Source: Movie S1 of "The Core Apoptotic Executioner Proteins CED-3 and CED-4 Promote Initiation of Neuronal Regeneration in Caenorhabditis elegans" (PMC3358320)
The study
The authors use a femtosecond laser to sever single labelled neuronal processes in living C. elegans, film the neurons afterwards, and compare wild type with mutants in cell death and calcium-handling genes.

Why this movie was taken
It is the wild-type example. It shows one ALM touch (mechanosensory) neuron in an adult wild-type worm. The process was targeted 13 µm from the cell body; the arrow in the first frame marks the target. The caption calls this process a dendrite, while the main text calls it an axon. The single greyscale panel shows a fluorescent label filling the neuron, probably GFP driven by the touch-neuron promoter mec-4, though the caption does not name the marker. The method used to hold this worm still is not stated; the paper's time-lapse movies used microfluidic channels or stiff agarose pads. Frames are 15 min apart, from 0 min (laser cut) to 570 min, with the time printed at top left. Scale bar 10 µm.

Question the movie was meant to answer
What, if anything, changes in the shape of the neuron and its processes in the hours after the cut, where, and when?

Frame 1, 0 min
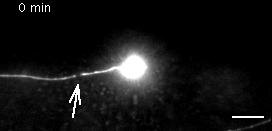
ALM is a gentle-touch receptor neuron. It has a cell body midway along the body wall and, in other work, one long process running anteriorly beside the skin. That process carries the MEC-4 mechanosensory channels and a bundle of specialised microtubules, senses touch along its length, and passes the signal to partners in the head. Its distal part depends on the cell body for proteins and organelles moved along those microtubules. Cutting it therefore poses two questions: whether the stump still joined to the cell body can reseal and regrow, and whether the isolated distal part degenerates, persists or is reconnected. Calcium entering through torn membrane is a likely early trigger, but this label fills the cell and does not report calcium.

The neuron has just been cut. The filled process is interrupted by a dark gap of roughly 1–2 µm, about 13 µm from the cell body, with both ends still in line, so the damage looks confined to the target. A gap in fluorescence could be bleaching alone, and later frames should test that. Both segments remain thin and continuous, without obvious swelling or fragmentation. The cell body is compact and carries only a blunt point, about 1 µm long, on its far side, so that point is not a response to the cut; glare could hide anything finer. The faint process beyond it probably belongs to another touch neuron.

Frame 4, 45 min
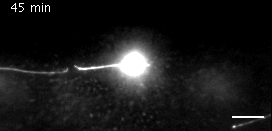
The neuron's proximal stump passes from sealing to probing within 45 min. By 15 min its cut end has rounded into a small bulb, probably as membrane reseals and cytoplasm or vesicles collect where microtubule transport now stops. By 30 min the bulb has shrunk to a tip with a small side bud, and by 45 min a thin, angled extension carries the stump about 2 µm farther from the cell body. This looks like early exploratory outgrowth, though one frame cannot show that it will last. Its speed suggests local actin and membrane remodelling, perhaps calcium-triggered, before new gene expression could contribute much.

The distal end first draws back by 1–2 µm, widening the gap, and later hooks in the same direction as the stump, so tissue movement may contribute to both bends. The distal segment remains continuous. The persistent gap and reshaped ends support a true cut, since GFP diffusion should have refilled a bleached stretch. The point behind the cell body is slightly clearer, but glare makes growth there uncertain.

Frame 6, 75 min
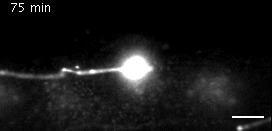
The proximal stump moves from tentative probing to rapid outgrowth and spans the injury by 75 min. At 60 min the hooked tip seen earlier has straightened without net advance, so that first probe did not build steadily. In the next 15 min the stump sends out a thin, beaded extension about 4 µm long, with a bright tip, plus a short side spot that is probably a second filopodium-like branch. Trying several directions would suit actin-driven exploration, with membrane perhaps supplied from the stump. A bead along the stump may be cargo held up behind the cut, though the label cannot identify it.

The new tip meets or overlies the severed distal end. Contact in projection does not show fusion: the processes may only touch or cross at different depths. In other work, cut *C. elegans* touch neurons can fuse through EFF-1. The distal segment remains continuous; its apparent thickening is probably focus, since the neighbouring process blurs too. The point behind the cell body has barely lengthened.

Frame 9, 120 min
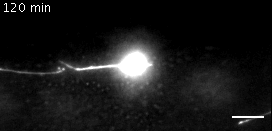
The stump's contact with the distal process does not hold, which argues against stable fusion. By 90 min a dark gap separates them again, as the stump tip draws back by roughly 1 µm. The side spot seen earlier stays about 3 µm behind this shortened tip. At 105 min the tip is again short and knobbly, and by 120 min it has become one thin, tapering process angled off the original line. It reaches about as far as the severed end, or slightly beyond, but passes about 2–3 µm to one side. The stump is therefore probably still exploring with unstable, actin-based protrusions, and the earlier "rapid outgrowth" has given little lasting advance.

The bead along the stump no longer stands out, because the stump around it has become as bright as the camera can record, but a slight local thickening stays at the same place through 120 min. It is therefore more likely a fixed varicosity than passing cargo. The distal segment remains continuous, without obvious beading. Small spots appear at its cut end by 120 min and could be local protrusions or shed membrane, though sharper focus may simply reveal them. The point behind the cell body persists without clear growth.

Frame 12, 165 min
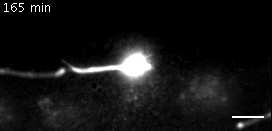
The cell body itself now begins to sprout. By 165 min a new thin spike, about 2 µm long, projects from its rear shoulder, away from the cut, and the neighbouring rear point looks blunter and more irregular. Focus is similar from 135 to 165 min, so the spike is probably a real filopodium-like, actin-based protrusion, though one frame cannot show whether it will last. Its distance from the wound hints that the response is no longer purely local; a spreading calcium or kinase signal, or membrane and cytoskeletal supply rerouted by the missing process, could explain it.

The stump still makes no lasting advance. Its angled extension persists at 135 min, draws back by 2–3 µm at 150 min, leaving a small knob near its base, then partly re-extends by 165 min. The distal segment stays separate and continuous. The spots at its cut end give way to a rounded bulb, which could mean resealing, but defocus also rounds the neighbouring process's end and probably explains much of the general thickening.

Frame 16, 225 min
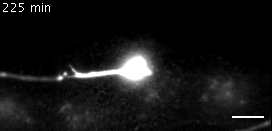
The neuron keeps remodelling its cut end without net regrowth. The thick stump ends at about the same distance from the cell body throughout, while its angled filopodium-like branch shortens to about 2 µm by 195 min, is a nub by 210 min and regrows to about 3 µm by 225 min, still reaching less far than at 165 min. A second, fainter thread now runs from the stump along the original path to the severed end. The gap is still dark at 180 min, but the thread spans it from 195 min and looks unbroken in the sharply focused 210 min frame. The two parts are therefore in contact, or overlapping at different depths, for a second time. The stump probably has actin for probing but has not yet built a microtubule-supported process that could stabilise an advance.

The cell-body spike is gone by 180 min, so it was a transient protrusion rather than established sprouting, although the rear point remains. The distal bulb resolves into two beads that persist in sharp focus at 210 min, weakening the resealing-bulb reading; local fragmentation or trapped membrane is possible. The rest of the visible distal segment remains continuous, with no widespread degeneration almost four hours after the cut.

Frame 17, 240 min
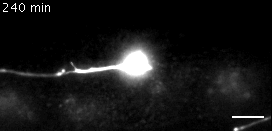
The neuron is now investing more in the path back toward its severed process than in the side branch. The faint thread seen since 195 min is brighter at 240 min and runs about 4 µm from the stump to the nearer distal bead, with no clear dark gap. The angled branch has shortened slightly to about 2.5 µm, within its usual fluctuation. The thread probably began as an actin-based protrusion that has gained membrane or cytoplasm, and adhesion to the old process or its track could be steadying it. Slightly sharper focus may also make it look more complete.

This is the second apparent contact. The one at 75 min broke within 15 min, so persistence matters more than touching, and a filled-cell label cannot separate overlap from fusion. The two distal beads now lie closer together, which suggests that the cut end is still being remodelled. The rest of the visible distal segment stays continuous, and the cell body keeps its rear point without new growth.

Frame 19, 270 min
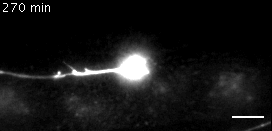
The stump now probes from two places while strengthening its link to the old path. The angled branch, about 2.5 µm long at 240 min, roughly doubles to about 5 µm by 255 min, then shortens slightly and leans toward the distal process by 270 min. A bud about 1 µm tall rises 3–4 µm behind the branch base, where there was only a slight shoulder before, and it lasts through both later frames. Protrusive activity therefore extends back along the shaft, probably as new actin-driven filopodia, so the neuron is backing the side branch and the old path at the same time.

The thread toward the severed end dims at 255 min, then by 270 min is brighter than at any earlier time. It meets a distal end drawn out toward the stump, with the second bead as a side knob. The link has now lasted at least an hour, far longer than the contact at 75 min, so adhesion is plausible, but fusion remains unproven. The thick stump has not advanced, the distal segment stays continuous, and the cell body's rear point has not grown.

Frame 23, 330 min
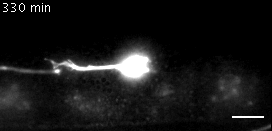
The proximal stump first fills in its link with the old path, then loses it and sends out its largest outgrowth so far. The thread is still unbroken at 285 min. By 300 min tissue movement brings the ends closer and the stump pushes a blunt tip along the thread's line, leaving only a short, slightly narrower neck before the distal beads; a small opposite-side bud is present as the angled branch shortens. By 315 min the stump overlies or touches the nearest distal bead and its tip hooks aside. By 330 min this link, seen in projection for about two hours, is gone: the old line is dark, and a broad, forked process reaches about 8 µm farther, passing beside the severed end and roughly 4 µm beyond it. The contact was therefore probably adhesion or overlap rather than stable fusion.

The fork resembles a growth cone, probably with actin-rich protrusions and enough membrane to widen the base, but earlier advances collapsed within 15 min. One fork comes close to the distal bead, so new contact remains possible. One distal bead separates by 315 min, favouring local pinching or shedding, while the rest stays continuous. The cell body's rear sprouts short points again, one a shoulder spike at 285 min, so distant protrusion recurs.

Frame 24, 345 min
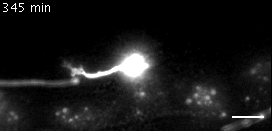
The stump keeps its forked, growth-cone-like ending for another 15 min, so this outgrowth did not collapse as the early ones did. It ends about 5–6 µm nearer the cell body, but the severed distal end has shifted by about the same amount and the stump now bows. Local contraction or bending of the body wall therefore explains most of the apparent shortening. Relative to the distal end, the outgrowth still reaches about 4 µm beyond it. The fork and distal end may move together because both adhere to the same tissue, or to each other.

The slender stalk and side fingers have become a broad, irregular web, probably from this compression plus actin and membrane remodelling; the outermost tip is softer, partly from defocus. One prong still points at the distal bulb, but fusion remains unproven. The distal segment stays continuous, its thickening being defocus. The shaft bud persists, while the cell body's rear points appear reduced to one.

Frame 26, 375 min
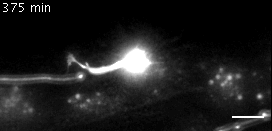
The stump consolidates its outgrowth into a slender stalk carrying a compact, flared ending, the clearest growth-cone-like form so far. Its reach, about 4 µm past the severed end, barely changes, so the neuron is reorganising its protrusions rather than advancing. The web thins by 360 min and a fan has formed by 375 min, probably as actin and membrane concentrate at the tip while side protrusions withdraw. A side spike with a bead near its tip at 360 min shortens and loses the bead, and the shaft bud nearly flattens.

The prong aimed at the distal bulb is gone by 375 min, leaving a dark gap that argues against fusion there. A fine filament from the fan now points toward the distal process farther along, but contact is unresolved. The distal segment remains continuous; its double edges are defocus, shared by the neighbouring process.

The cell body shows a small shoulder spike again and a faint rear thread about 4 µm long, probably renewed filopodial probing, though focus and glare affect its visibility.

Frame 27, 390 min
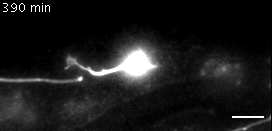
The stump holds its growth-cone-like ending for another 15 min and reshapes it with little further advance. The open fan fills into a compact, sheet-like body, while its fine filament toward the distal process is replaced by a thicker finger about 2 µm long, angled farther along the body. The finger leaves a clear gap of several micrometres, so the possible contact at 375 min is not sustained. Actin is probably still driving sheet and finger turnover, while the steadier stalk could be gaining microtubule support, which this label cannot show.

Along the shaft, the spike near the stalk's base shrinks to a nub as the older bud, farther back, rises again as a low bump. The cell body's faint rear thread gives way to a short, tapered point, and the shoulder spike is reduced.

Sharper focus shows the distal segment thin and continuous, ending in one compact bulb. This revives resealing as a plausible reading, and the process shows no widespread degeneration at 6.5 h.

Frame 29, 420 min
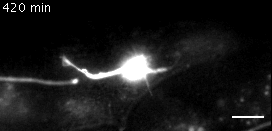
The cell body has become the neuron's most active site of outgrowth, on the side away from the cut. Its rear point lengthens from about 3 µm to 5 µm with a beaded tip by 405 min, then to about 6 µm by 420 min while thickening into a blunt process. Growth in two successive steps plus added width suggests more than a filopodium, probably with membrane and cytoplasm, perhaps microtubules, moving in. A fainter thread may curve on beyond it, but could be tissue outline. A separate straight spike, about 6 µm long and very thin, appears from the rear flank by 420 min, resembling an actin-based filopodium.

The stump does not advance: its tip and the severed distal end shift together by about 1.5–2 µm, so the tissue has moved. Its ending shrinks to a small wedge and loses the side finger, as if growth there has paused. Diverted supply is possible but untested. The distal segment keeps its bulb and stays continuous and separate.

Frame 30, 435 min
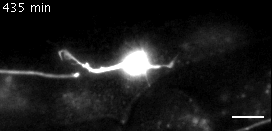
The neuron's rear process is maturing from a blunt sprout into one with a growth-cone-like tip. It gains another 1–2 µm, so it now reaches about 7–8 µm from the cell body, and ends in a small flare from which a fine filament about 3 µm long angles away. A third successive advance makes sustained outgrowth more likely than passing filopodial activity; membrane is probably moving to the tip while actin drives the probing filament. That filament lies near the faint thread seen at 420 min, so the thread was probably part of the neuron. The separate thin flank spike shortens to about 4 µm and dims, as an unsupported filopodium would.

The stump is active again, so its apparent pause was brief and gives little support to diverted supply. Its wedge opens into a hooked, loop-like ending that reaches about 1 µm farther past the severed end, and the nub at the stalk's base sharpens. The distal segment remains continuous and unconnected.

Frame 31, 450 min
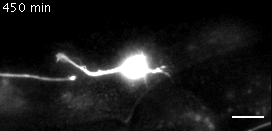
The neuron's rear process stops its steady advance and splits into competing branches. Its bright, thick base keeps a length of about 4–5 µm, while the thinner neck and flared tip beyond it, with their filament, are replaced by a short, beaded prong and a thin, curved filament about 5 µm long that angles the opposite way. The filament ends at least as far out as the old flare, so the neuron is redistributing its growing tip rather than withdrawing the sprout. Actin-driven protrusions are probably testing new directions from a base that holds, perhaps because it has more stable microtubules, which this label cannot show. The earlier reading of a maturing growth-cone-like tip was premature, since that tip lasted only one frame. The flank spike persists, faint and little changed.

The stump's hooked loop closes into a compact, ragged flare with no clear net advance past the severed end, and the nub at its stalk's base shrinks. The distal segment keeps its bulb and remains continuous and separate.

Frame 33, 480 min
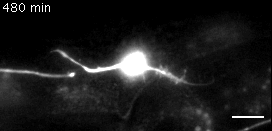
The neuron has put out its longest growth so far from the rear of the cell body, away from the cut. The rear process goes from about 8 µm to about 20 µm by 465 min, at least 0.8 µm per minute, then holds that reach to 480 min, when its tip curls slightly to one side. The new shaft follows the direction of the curved filament seen at 450 min, so that branch probably won and the branching was reorganisation before a burst.

The order suggests a thin leader that is then filled in. At 465 min a slender shaft carries a flat, sheet-like web about 6 µm out, with a tapering thread beyond. By 480 min the shaft is thicker, and the web has given way to short spikes and a side branch, about 3–12 µm from the cell body. Actin probably drives the web and spikes, while membrane and perhaps microtubules enter the shaft.

The stump's flare narrows to a hooked, tapered tip that gains roughly 1–2 µm past the severed end, so both sites can grow together. The distal segment stays continuous and unconnected.

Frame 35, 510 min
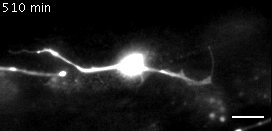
The neuron is now extending fine leaders from both ends and thickening the routes behind them. The stump's tip gains about 2 µm past the severed end by 495 min. By 510 min it ends in a bead with a wavy filament about 9 µm long, reaching roughly 17 µm past that end. The severed end itself shifts about 3 µm with the tissue, so I measured relative to it. The filament is probably an actin-driven probe whose survival is untested, while the steadier stalk could be gaining microtubules.

The rear process keeps its 20 µm reach but turns sharply. Its tip hooks by 495 min, with a faint thread about 6 µm long already leading sideways, and this thread is about 11 µm long and clearer by 510 min. The outer shaft fills into a sheet as most side spikes disappear, supporting the leader-then-filling sequence.

The distal segment stays continuous and unconnected. Its bulb enlarges, and a slight brightening that has sat about 15 µm along the segment since about 450 min becomes a distinct bead. Growth in one place suggests accumulating cargo or early local swelling, although the neighbouring process also looks more beaded, so focus may contribute.

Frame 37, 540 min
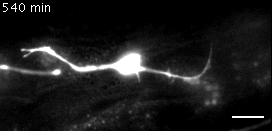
The stump is trading a long probe for a sturdier, shorter ending. By 525 min the 9 µm filament has given way to two fine branches about 4 µm long, one along its line and one angled toward the distal segment. By 540 min these are brighter prongs, about 3 µm long with swollen tips. Farthest reach falls from about 17 to 15 and then about 11 µm past the severed end, while the bright stalk and its ending fill in from about 7.5 to 11 µm. Actin probes are probably being pruned or drawn in as membrane, and perhaps microtubules, enter the stalk.

The rear process keeps its sideways turn. Its outer thread shortens to about 7 µm with a thicker base, then re-extends to roughly 12 µm as the sharp corner and sheet become a smooth curve with a small remnant web. This suggests the turn is being consolidated, although new short spikes midway show that the shaft still probes.

The distal segment stays continuous and unconnected. Its bead persists about 16 µm from the bulb, so local swelling or stalled cargo is likelier than focus alone.

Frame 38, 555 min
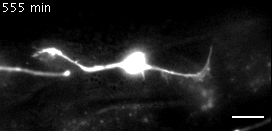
The neuron swaps slender probes for broad, ragged edges at both growing ends without lengthening. The stump still reaches about 11 µm past the severed end, but its two prongs become a frayed, growth-cone-like flare with several short fingers and a faint web, while a small new spike rises midway along the stalk. The whole neuron has shifted by nearly 2 µm; relative to the cell body, the stump tip and severed end both come only about 1–1.5 µm closer, so this is mostly tissue movement rather than retraction. Actin is probably rebuilding the tip into a sheet while the stalk holds its length.

The rear process keeps its turn, but the smooth curve becomes a sharp corner filled by a spiky web, and the outer thread shortens to about 10 µm. My reading of a consolidated turn was premature. The midway spikes give way to a faint web and a roughly 3 µm spike nearer the cell body, while a separate short spike on the cell body's flank persists.

The distal segment stays continuous and unconnected. Its bead is fainter and flatter, which suits dispersing cargo or focus better than progressive swelling.

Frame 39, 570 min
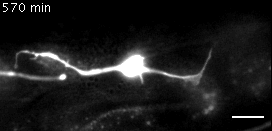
The stump again converts its broad ending into a slender probe, this time hooked toward its own severed distal part. The ragged flare narrows and sends out a thread about 10 µm long, taking its reach from about 11 to 15 µm past the severed end. The thread bends sharply and stops within about 2 µm of the distal segment, near its bead. Local adhesion or guidance cues could steer it, but a gap remains and earlier probes were lost within 15 min. Behind it the stalk stays thick, and its midway spike persists with a new nub opposite.

The rear process holds its overall reach and turn. Its spiky corner web smooths into a compact sheet, the midway web fades, and the spike nearest the cell body lengthens slightly.

The distal segment remains continuous, and its bead is bright again, so the earlier suggestion of dispersing cargo now looks wrong. At 9.5 h, the neuron has regrown from the stump and sprouted from the opposite side of its cell body, without visible reconnection or widespread distal degeneration.

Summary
ALM, a touch neuron, depends on transport from its cell body to supply its long process. Cutting it leaves a supplied stump and an isolated distal segment. The stump rounds by 15 min, probably resealing, then puts out short protrusions that mostly vanish within 15–30 min. A contact with the severed end at 75 min is lost by 90 min. A thin thread then links stump and severed end, in projection, from 195 to 315 min, brightening over time, but it too is gone by 330 min. The stump thickens by 210–225 min, but lasting advance begins only around 330 min, when a forked, growth-cone-like ending passes the severed end. It later alternates between broad flares and thin probes, reaching about 15 µm past that end at 570 min.

The cell body has a small point opposite the cut from the start and makes brief spikes there at 165 and 285 min. A rear process grows from 405 min, splits into branches at 450 min, extends to about 20 µm by 465 min, then turns. Actin probably drives the probes, with membrane and perhaps microtubules filling those that survive. The distal segment stays largely continuous.

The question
The neuron changes shape in three places. The stump remodels within 15–45 min and gains lasting length from about 330 min (compare 225 and 375 min). The cell body sprouts away from the cut, briefly at 165 and 285 min and substantially from 405 min (450 and 570 min). The severed distal end becomes beaded, then bulbous, but the visible segment does not fragment widely.

The movie answers clearly what changed, where and when, within its 15 min sampling and for this one neuron. It answers only partly whether repair succeeded: a two-hour link did not last and no connection is visible at the end, but a filled-cell label cannot test fusion, function or mechanism, and there is no uncut control.

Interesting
1. The cell body grows a long process opposite the cut, hours after the stump first responds. Injury may loosen the neuron's polarity through a cell-wide signal. The cut is a likely cause: another wild-type ALM in this paper's Movie S2 sprouts opposite its cut by about 70 min, and cut ALM neurons are reported to regrow from both stump and cell body [PMC6746752]. Old, uncut ALM neurons also sprout from the rear of the cell body, over days [PMC13028374], so mock-cut controls are still needed. EBP-2 imaging of microtubule polarity and *dlk-1* mutants would test the mechanism.

2. Both sites seem to send out thin leaders, some of which later fill while most are lost. Microtubule entry may decide survival; in cut PLM neurons, persistent microtubule growth leads to functional growth cones [PMC4892358]. I am moderately sure of the pattern, given the coarse sampling, and the mechanism here is a guess. Imaging actin and microtubule markers every minute or less would test it.

3. The stump held a link to the severed end for about two hours before growing past it, and its last probe hooks to within about 2 µm of the distal segment, near a bead that had brightened in place since about 450 min. The segment could attract or hold regrowth, though the link may have been overlap and the last probe is a single frame. Removing the distal segment would test attraction; photoconverted label in the stump and *eff-1* mutants, filmed for longer, would test fusion.

